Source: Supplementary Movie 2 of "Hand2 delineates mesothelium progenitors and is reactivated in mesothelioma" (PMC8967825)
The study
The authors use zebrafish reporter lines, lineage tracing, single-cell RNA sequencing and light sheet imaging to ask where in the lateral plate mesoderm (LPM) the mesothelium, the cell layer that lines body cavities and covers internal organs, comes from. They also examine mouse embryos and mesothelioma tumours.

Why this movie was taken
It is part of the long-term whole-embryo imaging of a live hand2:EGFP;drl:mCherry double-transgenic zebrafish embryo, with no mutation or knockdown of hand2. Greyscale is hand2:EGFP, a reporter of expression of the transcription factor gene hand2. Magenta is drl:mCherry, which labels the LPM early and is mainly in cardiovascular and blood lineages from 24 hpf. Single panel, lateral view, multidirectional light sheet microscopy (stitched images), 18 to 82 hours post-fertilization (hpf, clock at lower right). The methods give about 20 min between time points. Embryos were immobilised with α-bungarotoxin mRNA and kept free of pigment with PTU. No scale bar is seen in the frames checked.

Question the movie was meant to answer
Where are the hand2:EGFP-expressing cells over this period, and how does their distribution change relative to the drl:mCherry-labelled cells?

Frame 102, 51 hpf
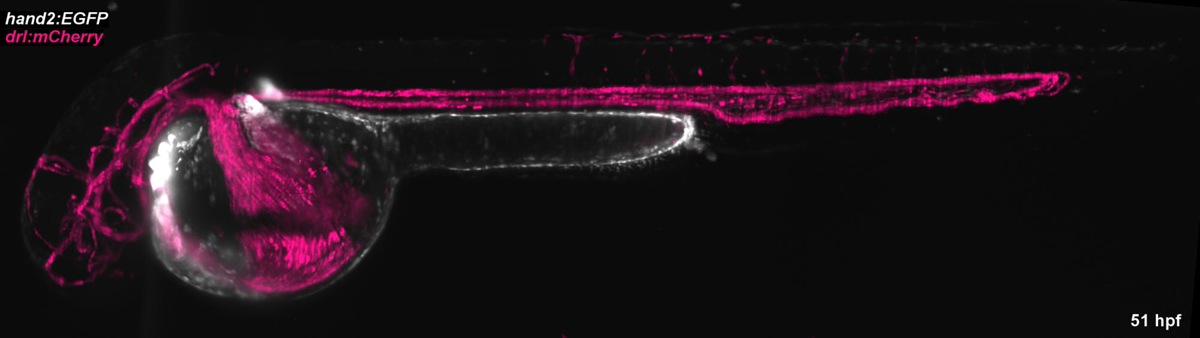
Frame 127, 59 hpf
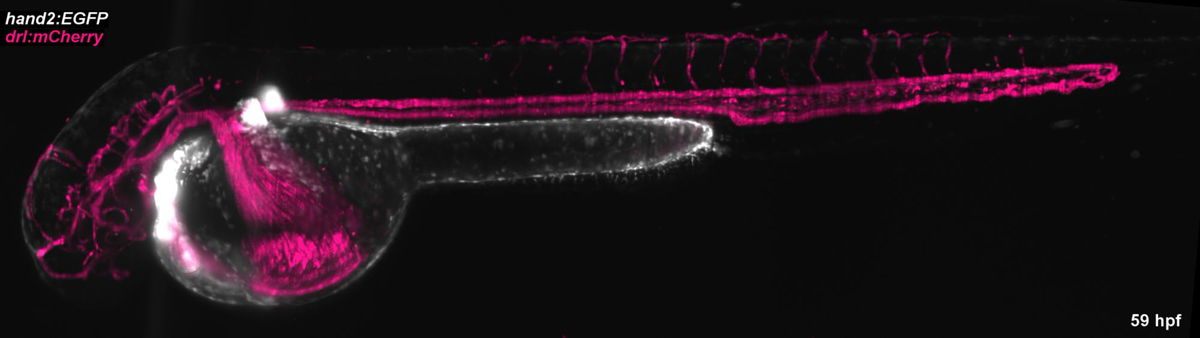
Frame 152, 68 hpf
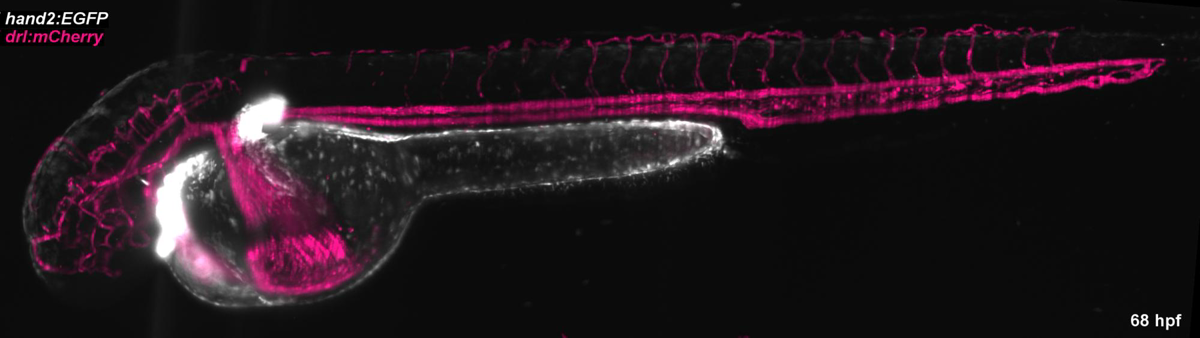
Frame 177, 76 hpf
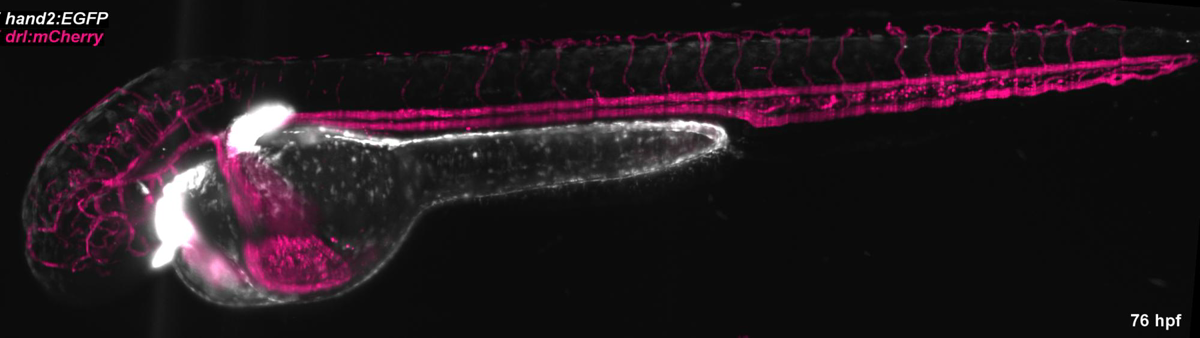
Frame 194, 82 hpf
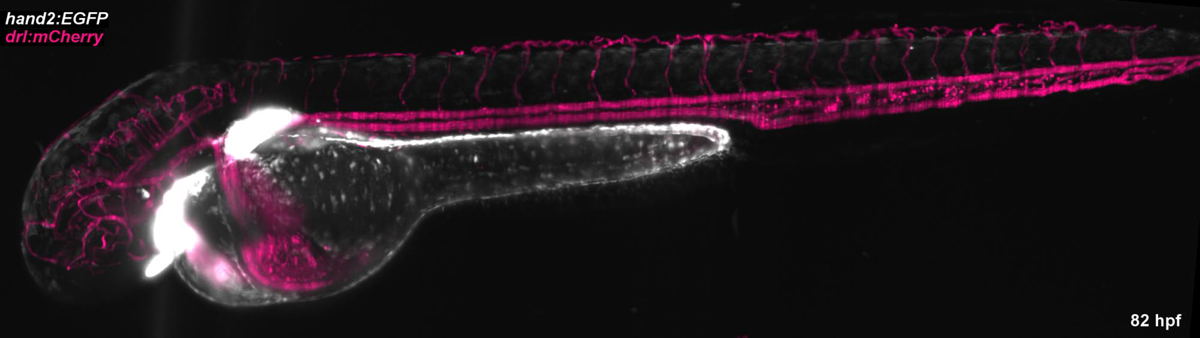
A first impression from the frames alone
Late hand2:EGFP rise along the dorsal yolk-extension border appears to progress from front to back. Seen: the border is brightest near the yolk-extension corner at about 63-70 hpf. The bright stretch then reaches farther caudally until much of the dorsal border is bright by 82 hpf, while the ventral border changes less. Established: this border lies beside the gut, where visceral mesoderm forms, and hand2 also acts in enteric neuron development. Inference: a rostrocaudal wave of visceral mesoderm or peritoneum maturation, or arrival of enteric neural crest cells. General EGFP accumulation would not by itself favour the dorsal side.

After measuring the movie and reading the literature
Gut-lining reporter brightens inward from both ends
In the one zebrafish embryo that could be followed, a reporter for the gene hand2 brightens in two bands beside the developing gut between about 60 and 77 hours, starting near the front and near the rear and reaching the middle last.

At 2.5 to 3.5 days the zebrafish gut is a straight tube on the yolk extension, gaining a wall of smooth muscle and peritoneum from lateral plate mesoderm. The first reader saw the hand2 reporter brighten along this border from front to back.

First, the limits. This is one embryo, without markers. In the side view a uniform gain acting on an uneven starting pattern explains 94% of the log-rise and nearly reproduces the moving front. The front that the first reader saw is therefore not, on its own, evidence for a wave. Many late dorsal pixels also saturate.

Two parts survive. The rise is mainly dorsal: from 52 to 82 hpf the dorsal border gains 2.47-fold and the ventral 1.46-fold, separating after 64 hpf. And timing does vary along the gut when viewed from above in Movie 3, where two bands flank the dark midline. With each position normalised to its own early level, both bands (2 of 2) reach a 1.5-fold rise at about 60 hpf near the corner and later behind it: 64-67 hpf at 0.1 of extension length, 67-73 at 0.2, and 75 or never at 0.3. Similar baselines along the upper band make uniform gain a poor explanation there.

The single-wave description is nevertheless wrong. The rear is already bright at 45 hpf, and in both bands positions 0.7 and 0.6 rise at 61-62 and 66-68 hpf, before the middle. The upper middle rises at 74 hpf; the lower middle barely rises at all. The pattern converges from both ends.

Movie 3 is very probably the same embryo. Single wild types at 3 dpf in Movie 4 and Supplementary Figure 8 have full-length bands. They neither repeat nor cleanly refute the timing.

The likeliest tissue is visceral mesoderm. The authors label these bands visceral peritoneum, and sections at 3 dpf show reporter around the gut overlapping smooth-muscle staining. Published smooth-muscle onset at 56-72 hpf fits, as a correlation. Enteric neural crest is less likely, because the rear leads the middle and the bright texture does not travel, but no crest marker was available. Migration, crowding and expression are not separated.

Movie 3's legend already states that visceral peritoneum forms by a medially moving front along the anterior-to-posterior axis, so the front half is reported. The measured timing and the early rear domain are not in the passages and figures read. This is a modest refinement needing unsaturated kymographs from the other five embryos.

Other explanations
1. Uniform EGFP gain on a graded baseline. For: explains 94% of the side-view log-rise and its fronts. Against: in the dorsal view it explains 50% (lower) and 83% (upper), and places with similar baselines rise 1.5-fold up to 14.7 h apart. About 20% as the main account overall; it is sufficient for the side view alone.
2. Enteric neural crest arrival, about 10% as main cause. For: front-to-back in the front third; hand2 is enriched in enteric neurons. Against: the rear rises before the middle; stationary bright texture; gut colonised by 74 hpf while the middle is only then rising. Faint migrating cells would be missed; no crest marker, so a contribution is untested.
3. Geometry (thinning yolk extension, edge-on stacking, gut changing shape), about 15%. For: projections cannot separate crowding from brightness. Against: the ordered rise is also seen from above.
4. Focus or drift, <5%: background constant, ventral border nearly level after 70 hpf. Deconvolution or stitching differences along Movie 3 cannot be tested.

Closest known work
Nearest: PMC8967825, the source (opened): same embryo and reporter, names the bands visceral peritoneum, and states anterior-to-posterior formation. Left as new: measured timing of the late rise, and the early rear domain that makes the middle last.
PMC3940907 (opened): summarises gut smooth-muscle marker onset at 56-72 hpf; no hand2, no position along the axis in the passages read.
PMC5389105 (opened): gut colonised by crest by 74 hpf, hand2 enriched in enteric neurons; basis for rival 2.
PMC3433428 (opened): posterior intestinal smooth muscle at 74-76 hpf; no hand2 progression.
Not readable: PMC4739357 (Seiler 2010); Reichenbach 2008 seen only as a citation. Either could report a regional order.

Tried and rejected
Threshold fronts in the side view: dropped as evidence because a uniform-gain null reproduces them. Side-view half-maximum and 1.25x times: noisy and non-monotonic. Fold change by 72 hpf in the side view: not ordered. Six-hour increment windows: one inversion in the front half (u 0.02-0.15 peaks at 76-82 hpf, after 0.15-0.3 at 70-76). Movie 3 as replicate: same embryo. Movie 4 and Supp. Fig. 8 wild types: no gradient at 3 dpf. Caudal transport: not seen. The two bands differ: the lower hardly rises at u=0.3-0.5 (end 1.44, 1.01, 1.10 fold), the upper does (3.30, 3.62, 1.93). First tip finder failed. The saturation count in a check is not used, because the display clips below the colour map's top.

